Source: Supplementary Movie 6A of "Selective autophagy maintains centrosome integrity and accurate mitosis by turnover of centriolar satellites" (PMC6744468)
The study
The authors use siRNA to deplete proteins needed for autophagy, such as ULK1 and ATG7, in U2OS human osteosarcoma cells, and ask whether this affects centrosomes, mitosis and what becomes of the cells.

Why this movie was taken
It belongs to a set of longer recordings that follow cells through mitosis and beyond. The cell line stably expresses histone H2B-GFP (green, marks DNA and chromosomes) and mRFP-α-tubulin, but only GFP and DIC (transmitted light) were recorded in this set, to limit light damage. This file is a single panel showing the green channel only; the label siATG7 means ATG7 was depleted. The printed clock counts minutes from nuclear envelope breakdown (time 0) and runs from -5 to 505 min, with frames about 5 min apart. The scale bar has no printed length; the matching figure gives 10 µm.

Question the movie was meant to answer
How do the chromosomes behave when an ATG7-depleted cell goes through mitosis, and what is the fate of the cell afterwards?

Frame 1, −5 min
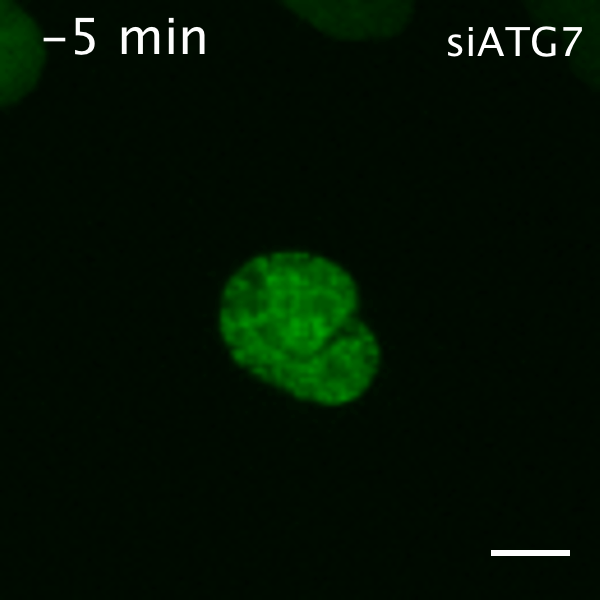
This U2OS cell is on the verge of mitosis, with its chromatin apparently beginning to condense inside a nucleus that still has a sharp boundary. H2B-GFP sits in the nucleosomes, so it reports DNA only; the spindle, centrosomes and cell outline are present but unseen. The chromatin is grainy and thread-like, with darker patches that are probably nucleoli, and it is brighter than in the neighbouring nuclei, which fits late G2 or early prophase, although expression level or focus could also explain the brightness.

Normally, CDK1–cyclin B drives condensation and envelope breakdown, two centrosomes organise a bipolar spindle, and the checkpoint delays anaphase until every kinetochore is attached. Sister chromatids then separate into two equal sets. ATG7 is the E1-like enzyme that drives LC3 lipidation and ATG12–ATG5 conjugation, so its depletion should impair autophagosome formation. If autophagy helps limit centrosome components, its loss could yield extra spindle poles and missegregation, which the chromosomes would reveal.

The nucleus is already abnormal: it spans roughly 20 µm and a deep cleft divides it into a large and a smaller lobe. That could be the legacy of an earlier faulty division, but U2OS nuclei are often irregular, and an infolded envelope or two overlapping nuclei would look similar.

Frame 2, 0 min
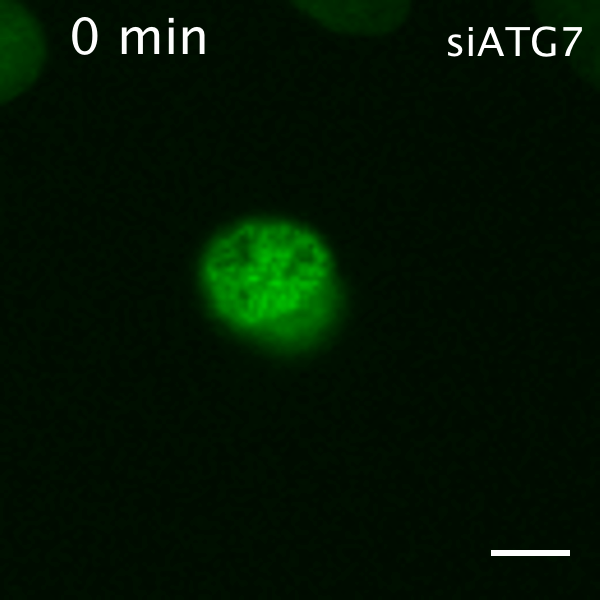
The cell is now passing from prophase into prometaphase: its chromatin has compacted into coarser, brighter threads with clear gaps between them, as expected when CDK1–cyclin B activates condensin. This strengthens the earlier prophase reading. The authors place envelope breakdown here. The softer nuclear edge fits that, but H2B-GFP does not mark lamina or membrane, and the chromosomes still sit together in a rounded mass, so dispersal by spindle microtubules has barely begun. The dark patches that remain may be dissolving nucleoli or just spaces between chromosomes.

The deep cleft is no longer visible and the whole mass has moved several micrometres while neighbouring nuclei hardly shifted. The cell is probably rounding up, tilting or lifting its nucleus, and dynein pulling on the envelope could add to this. The smaller lobe now appears as a blurred shoulder, so it has probably left the focal plane rather than merged. Nothing yet reveals pole number or an ATG7-specific defect.

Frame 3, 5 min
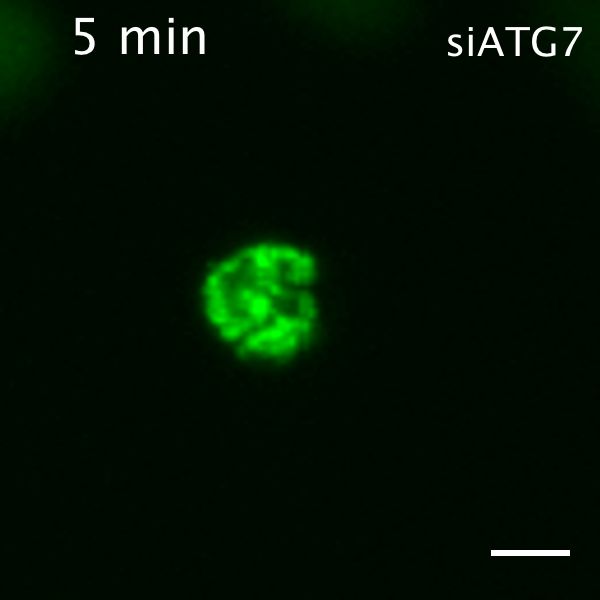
The cell is now in prometaphase. Its chromatin threads have thickened into short, bright rods and clumps with dark spaces between them, as condensin packs more H2B-GFP into each chromosome. The loss of a smooth outline, with a gap opening on one side, supports the envelope breakdown assigned to time 0.

The chromosome mass has shrunk from about 18 to 15 µm across. In other work on U2OS cells, actomyosin on envelope remnants contracts after breakdown and draws chromosomes inward, which could contribute here. However, the neighbouring nuclei have blurred, so the focal plane has shifted and this may be a smaller slice.

Chromosomes form a broken rim around a central cluster, with several clear pockets. In other human cells, early chromosomes ring the growing spindle, so microtubules probably fill some of these pockets. More than two could hint at extra poles, but unlabelled microtubules and normal early disorder leave this open. The smaller lobe is no longer distinct, and no plate has formed.

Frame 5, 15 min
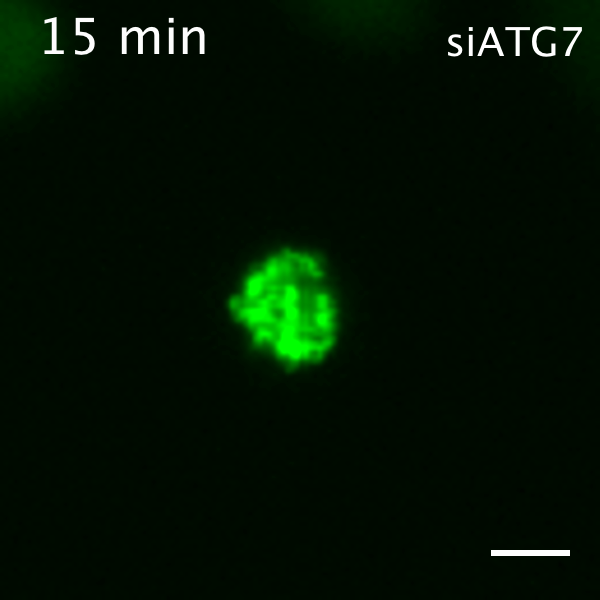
The cell remains in prometaphase, and its chromosomes are being reshuffled without yet forming a plate. The pocket that opened to one side at 5 min was closed off by a straight row of chromosomes at 10 min. By 15 min a dense bar crosses the middle of the mass, with a clear band between it and the outer row. The neighbouring nuclei are equally blurred throughout, so a further shift of the whole focal plane is unlikely and much of this is probably real movement, as kinetochores capture microtubules and motors such as dynein and CENP-E haul chromosomes along them.

The mass has also drifted about 3 µm while staying roughly 14–15 µm across, so net compaction has stalled. The bar and outer row could be a spindle ring seen obliquely, or arms of a plate forming between more than two poles; without tubulin, neither can be excluded. Fifteen minutes is still within normal alignment time, so this is not yet a delay.

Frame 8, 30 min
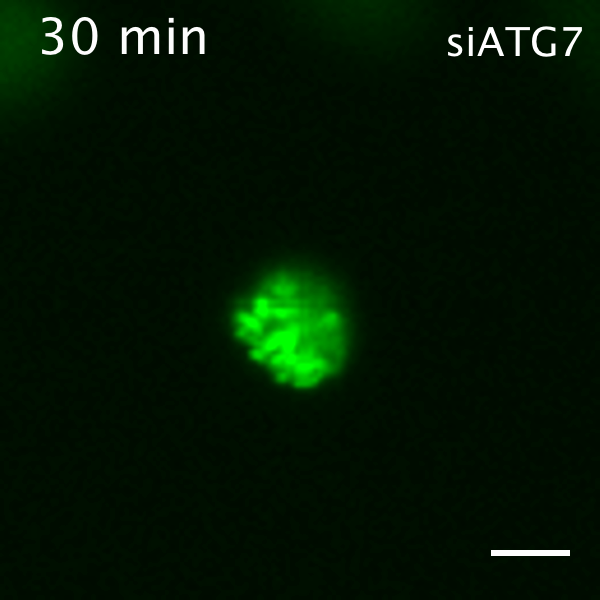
The cell is still in mitosis half an hour after envelope breakdown, with chromosomes still moving and no edge-on plate in view. The central bar and separate outer row of 15 min did not persist. By 25 min thick clumps branched around several clear pockets, and by 30 min that pattern had gone too, which weakens my earlier idea of stable plate arms. Kinetochores are probably still gaining, losing and correcting attachments, with Aurora B releasing faulty ones, while unattached kinetochores would keep the checkpoint on and restrain APC/C–Cdc20.

The mass remains about 15 µm across. One edge blurs at 20 and 30 min but not at 25 min, so the chromosomes there lie at a different height from the rest. The imaged slice may itself alternate, so the mass need not be rocking. A tilted sheet of chromosomes seen partly face-on would look like this, and so could a multipolar or disordered spindle. In the study's scrambled-siRNA control cell a plate is visible by 10–15 min, so congression looks slow here, though a plate facing the viewer would be hard to recognise.

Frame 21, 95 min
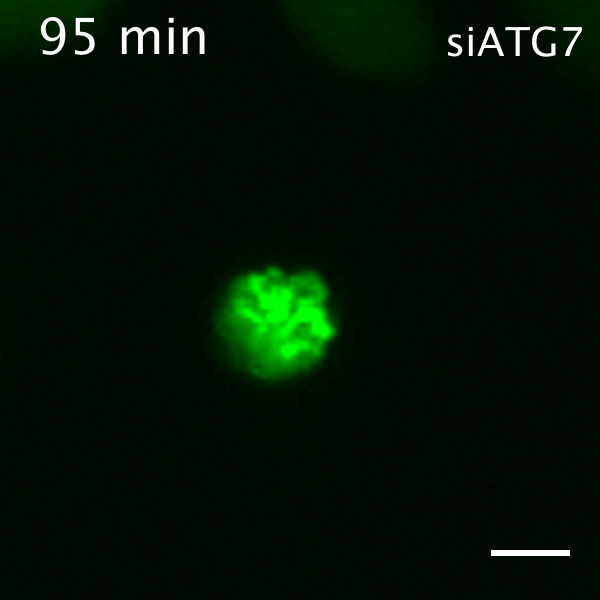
The cell is now held in a prolonged mitosis: 95 min after envelope breakdown its chromosomes are still condensed, with no edge-on plate and no anaphase. The study's scrambled-siRNA control cell has already separated its chromosomes by 55 min, so I would now call this a real delay. Persistent condensation implies that CDK1–cyclin B remains active, probably because unattached kinetochores keep the checkpoint restraining APC/C–Cdc20.

The arrest is not static. Clumps and clear pockets change repeatedly while the mass stays about 14–15 µm across, so forces are probably still moving chromosomes, although a changing slice contributes. The edge that blurred at 30 min blurs again at 80 and 90 min, and the opposite edge at 95 min. A steadily tilted sheet, or a lopsided mass, would do this if the focus simply alternated, so rocking is not shown. A plate viewed nearly face-on therefore remains possible: the control's plate, when it tilts at 45 min, also becomes a clumpy disc. Extra poles fit the pockets, and a monopolar or poorly focused spindle could too. One cell cannot tie this to ATG7 loss.

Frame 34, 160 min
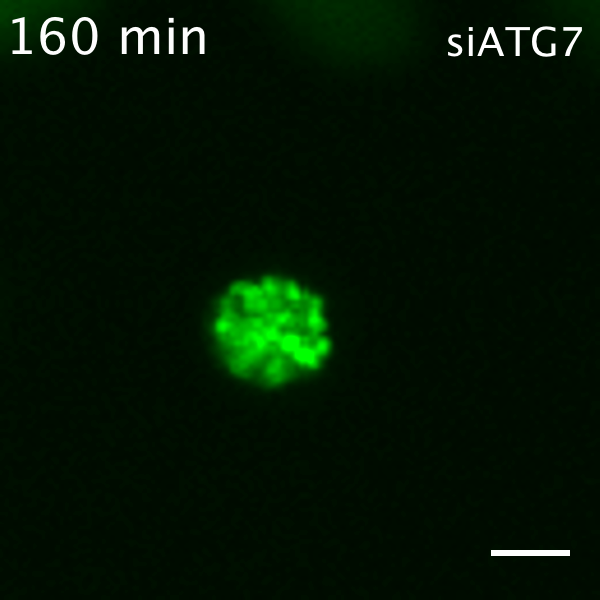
The cell is still arrested in mitosis: 160 min after envelope breakdown its chromosomes remain condensed, with no lasting edge-on plate, no separation into sets and no decondensation. CDK1–cyclin B activity is therefore probably still high, with the checkpoint unsatisfied, although slow cyclin B loss could be under way unseen.

At 100–110 min the chromosomes draw together into a dense oblique band, about 14 µm long and 9 µm wide at 110 min and the brightest concentration so far. By 115–120 min it has loosened into two clusters. This may be a partial alignment that could not be held, or a tilted plate passing through a favourable slice. The mass stays about 15 µm across. One edge blurs again at 140 and 150 min and the opposite edge at 155 min, as a tilted sheet under alternating focus would.

By 160 min many small, separate knobs fill the centre as well as the rim. In other arrested cells chromosomes keep shortening as condensin acts, though better focus could explain this too. The filled centre gives little support to a simple monopolar rosette, but a plate seen face-on can be filled, so it stays possible beside a multipolar or disorganised spindle. Nothing visible yet indicates death or mitotic exit.

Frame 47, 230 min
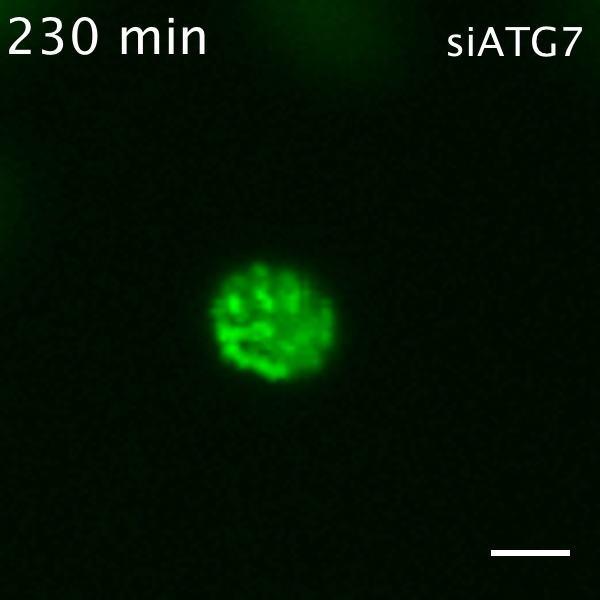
The cell remains in mitosis almost four hours after envelope breakdown, with still no edge-on plate and no separation into sets. The bright clumps persist and keep rearranging, so CDK1–cyclin B activity is probably still enough to hold most chromosomes condensed.

The chromosome mass is nevertheless loosening a little. Between 160 and 230 min its outline grows from about 174 to 195 µm² and its brightest regions dim by roughly one sixth, while the total H2B-GFP hardly changes. The evenly sharp mass at 225 min is already wider and dimmer, so this is not only loss of focus. Chromosomes may be scattering as sister cohesion tires, or beginning to decondense as cyclin B slowly falls; in other long arrests such loss lets cells slip out of mitosis without anaphase. The smooth half at 230 min is more likely defocus, since similar patches appeared at 185 and 200 min and vanished again. I would call slippage possible, not begun.

Small separate knobs are still present at 225 min, so the chromosomes look short and individual whenever the slice is sharp. Death is not evident.

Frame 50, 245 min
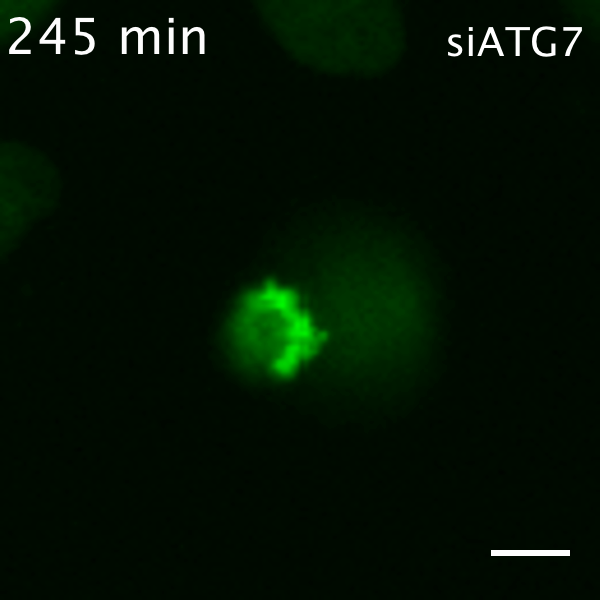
The cell has left its four-hour arrest and separated its chromosomes, and it is already dividing. At 235 min the chromosomes were still condensed clumps. At 240 min the mass was blurred with a few sharp spots and about 18 µm long, and by 245 min a compact, jagged crescent about 13 µm long remains. A broad, faint haze now lies some 10 µm away, where no chromatin was seen before. In the transmitted-light recording of this same cell, the body is still round at 240 min and two-lobed with a furrow at 245 min, and the haze sits in the second, highly refractile lobe. It is therefore another chromosome set, high above the focal plane. APC/C–Cdc20 has presumably released separase, and the still-condensed chromosomes make the slippage I raised at 230 min unlikely.

The sets part in depth as well as sideways, so the spindle axis leaned steeply out of the image. A plate facing the viewer could thus have existed during the arrest and looked like a clumpy disc. The delay is certain, whereas a failure to align is not. Whether the sets are equal cannot be judged yet.

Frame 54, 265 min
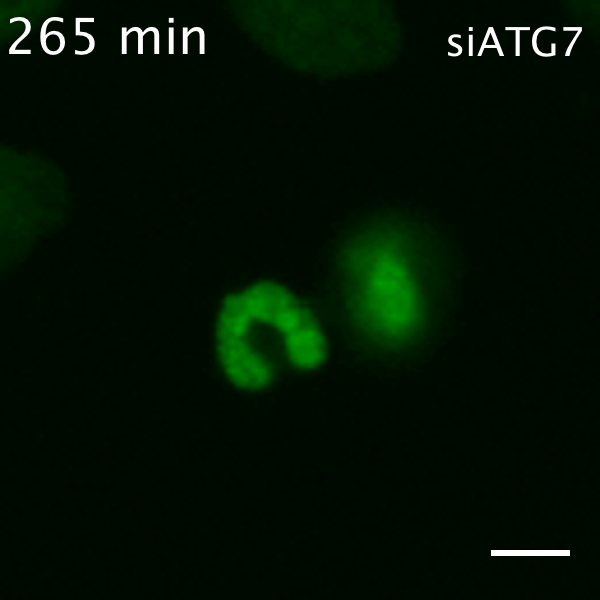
The cell has completed anaphase and is now in telophase, which makes slippage without segregation very unlikely. The haze beside the crescent has gathered into a second chromatin mass. It sharpens by 265 min while staying about 16 µm away. The transmitted-light recording of this cell shows two separate bodies by now, the nearer one already flattening and the sister still tall and round, so that set is settling toward the focal plane.

From 250 to 265 min the nearer set changes from bright knobs to a smoother, dimmer horseshoe. Falling CDK1 activity lets phosphatases reverse mitotic phosphorylation, so chromatin decondenses and an envelope probably reforms around it, though no membrane is labelled. In other cells, segregated chromosomes bend around a spindle pole when the pole protein NuMA builds up abnormally (PMC12669695). Something similar could create the hollow, but early nuclei in the study's control cell are notched too.

The two masses carry nearly equal total H2B-GFP (ratio about 1.0) and together hold about 95% of the mitotic signal. A large third set or a grossly unequal split is therefore unlikely, while single-chromosome errors would escape this measure. No bridge or lagging chromosome is visible in this slice.

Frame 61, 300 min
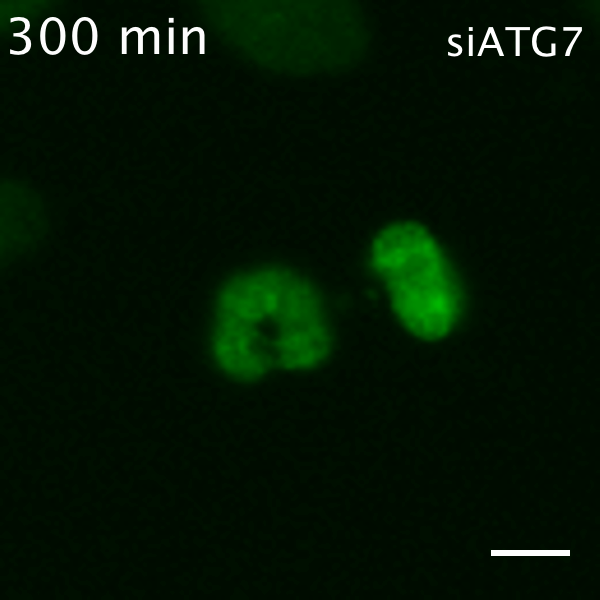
The division has produced two early-G1 daughter nuclei that are rebuilding interphase chromatin. The nearer nucleus spreads from about 14 to 15 µm and its texture evens out, as expected when decondensation and nuclear import swell a resealed nucleus. Its hollow narrows but persists as a small hole with a notch. The envelope probably formed around a curved chromosome set, perhaps trapping cytoplasm or a centrosome at the pole. Daughters of the study's scrambled-siRNA control are also notched soon after anaphase, so this shape is not yet proof of a faulty division.

The sister comes into focus as a bent, elongated nucleus with a side lobe. The nuclei move from about 16 to nearly 20 µm apart, and transmitted light of this cell shows the nearer daughter spread and the sister beginning to flatten beside it.

By 290–295 min, two tiny H2B-positive specks lie between them, fading or defocusing by 300 min. They are probably chromosome fragments or small micronuclei left by missegregation or a broken bridge, tempering my clean view at 265 min. The two nuclei still carry equal total H2B-GFP within about 4%, so no large imbalance or missing third set is apparent.

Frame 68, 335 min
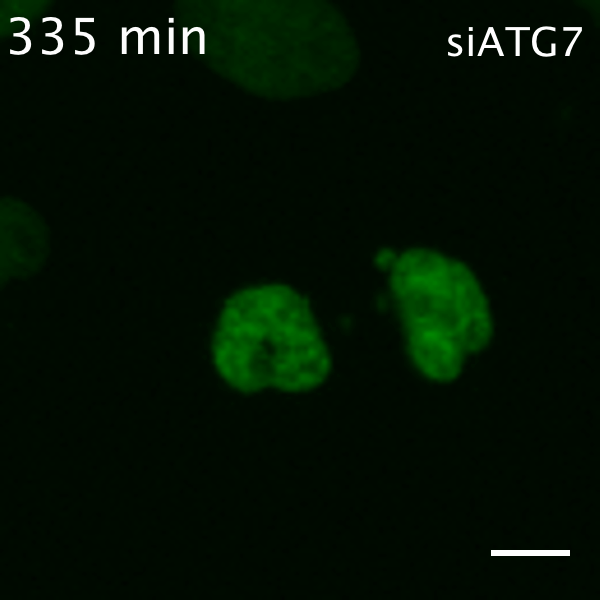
The daughters are settling into early G1 with irregular nuclei, and both still look viable. The two specks between them return whenever focus is good and barely move relative to the nuclei, so their fading at 300 min was defocus. Each holds only about 0.5% of a daughter's H2B-GFP, probably less than an average chromosome. A larger H2B-positive body, about 3 µm across, also sits against the sister nucleus from 305 min. These are probably micronuclei from lagging chromosomes or fragments, though the larger one could be a bleb still joined to the nucleus, and no envelope is labelled.

The sister nucleus broadens from roughly 10 to 13 µm, its signal evens out, and an outer lobe becomes distinct from 320 min, separated by a cleft. It is probably flattening as its cell respreads, although an overlapping separate nucleus could look similar. The nearer nucleus stays about 15 µm wide, so its swelling has slowed; its notch becomes shallower while the hole persists, dimmer-edged.

The long arrest thus ended in a division that shared total H2B-GFP equally, within about 3%, but probably left small fragments behind. What caused the arrest remains unknown.

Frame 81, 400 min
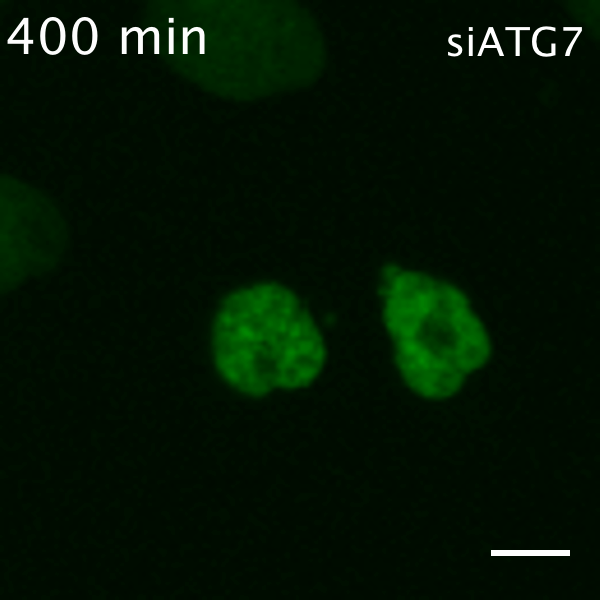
The two daughters remain in G1, and their misshapen nuclei are still remodelling with no sign of death or re-entry into mitosis. In the sister nucleus, small dark patches at 345–355 min give way to one H2B-poor area about 5 µm across by 380 min, which persists to 400 min. This could be nucleoli assembling and fusing as rRNA transcription resumes, or a cytoplasm-filled hole in a ring-like nucleus. The outer lobe now looks continuous with the chromatin around it, which weakens my idea of a separate overlapping nucleus.

The nearer nucleus becomes rounder and its hole and notch shrink, probably as the nuclear lamina and chromatin relax, although focus was lost at 370 min and the slice may differ.

The larger micronucleus-like body and one speck now abut the sister nucleus, while the other speck lies about 1 µm from the nearer nucleus, down from roughly 3 µm. Each daughter may have inherited fragments; a shift in slice or drawing in by the cytoskeleton could explain the new positions.

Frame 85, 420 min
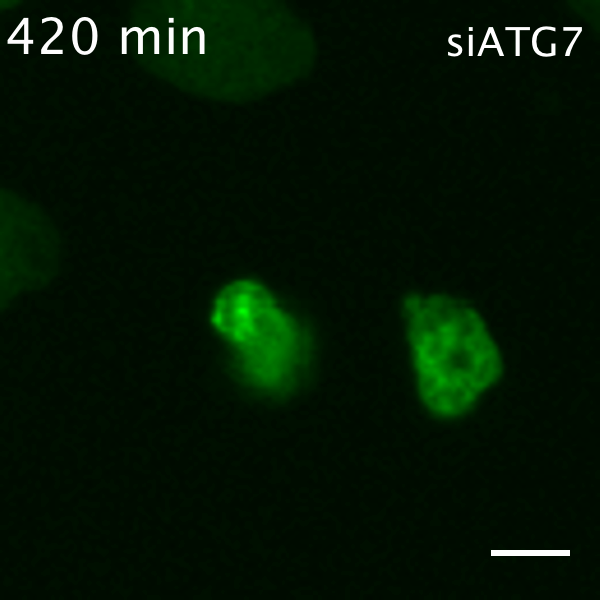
The nearer daughter has probably begun to die by apoptosis, less than three hours after its delayed division, while its sister stays in interphase. Its chromatin turns coarse and patchy by 410 min; then, within about 5 min, the nucleus shrinks and buckles into bright lobes. By 420 min it is a compact bright lobe joined to a blurred one. In other apoptotic cells, caspases cut lamins and ROCK1 and unleash the nuclease CAD, so chromatin condenses while actomyosin crushes and lifts the nucleus. Early mitosis is unlikely, since no separate chromosomes appear, but simple rounding or detachment remains possible without DIC. Discrete fragments are not yet seen.

The arrest, missegregation or DNA damage could be the trigger, as could imaging stress. The rounding I ascribed to relaxation at 400 min may instead have been an early sign of this collapse.

The sister's H2B-poor area fades at 410 min and returns, so slice matters; its slightly coarser chromatin at 420 min is not yet evidence of death.

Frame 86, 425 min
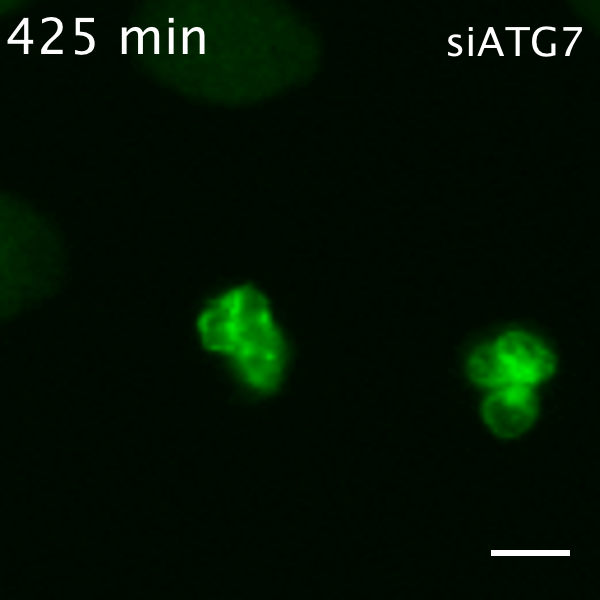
The sister daughter now joins the collapse, so both products of the delayed division are probably dying by apoptosis within minutes of each other. In one 5 min interval its flat nucleus buckles into three rounded lobes, each about 6–8 µm across, and shifts roughly 8 µm away from the other daughter. The lowest lobe has a bright rim and dim interior, which fits chromatin condensing against the envelope. In the transmitted-light recording of this cell, both daughters were spread at 405 min and are round, bright bodies with knobbly edges at 425 min, so their whole cells have contracted. In other apoptotic cells, caspase-cleaved ROCK drives actomyosin contraction and blebbing, and that force breaks up a lamina already cut by caspases (PMC8508646). The coarser chromatin I discounted at 420 min was probably an early sign.

The nearer nucleus comes into focus as one crumpled body with bright folds, still not clearly fragmented. In other work, sisters often die almost together because they inherit similar levels of apoptotic regulators; shared damage from the arrest could add to this. Neighbouring nuclei look unchanged, which argues against field-wide stress. No caspase reporter was recorded.

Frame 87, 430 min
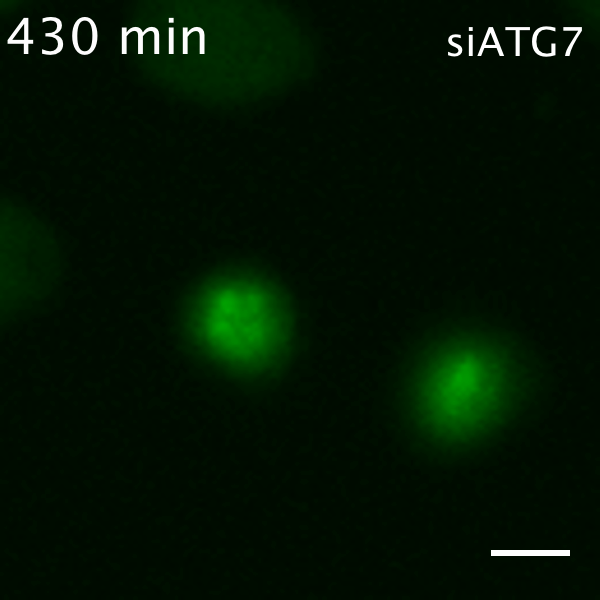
Both daughters stay rounded while their nuclei leave the imaged slice. Within 5 min each lobed nucleus becomes a rounded blur with no clear edge, the sister more so. The neighbouring nuclei soften by about a quarter, so a change in focus explains part of this. The rest fits nuclei raised inside rounded cells: transmitted light of this cell shows both as tall, bright bodies at 425 and 430 min, the sister with a small bleb at its edge. In other apoptotic cells, cleaved ROCK drives actomyosin contraction and blebbing (PMC8508646), and weakened adhesions could help the cells round up.

The sister nucleus swings about 6 µm back toward the other daughter, undoing most of its outward jump at 425 min, whereas the nearer one moves only about 2 µm. That reversal suggests the cell is writhing or tumbling rather than migrating steadily.

The lower H2B-GFP brightness comes from defocus, since the total signal of each nucleus is unchanged, so it does not show DNA loss. The sister's three lobes may persist unresolved. Fragmentation is still unproven.

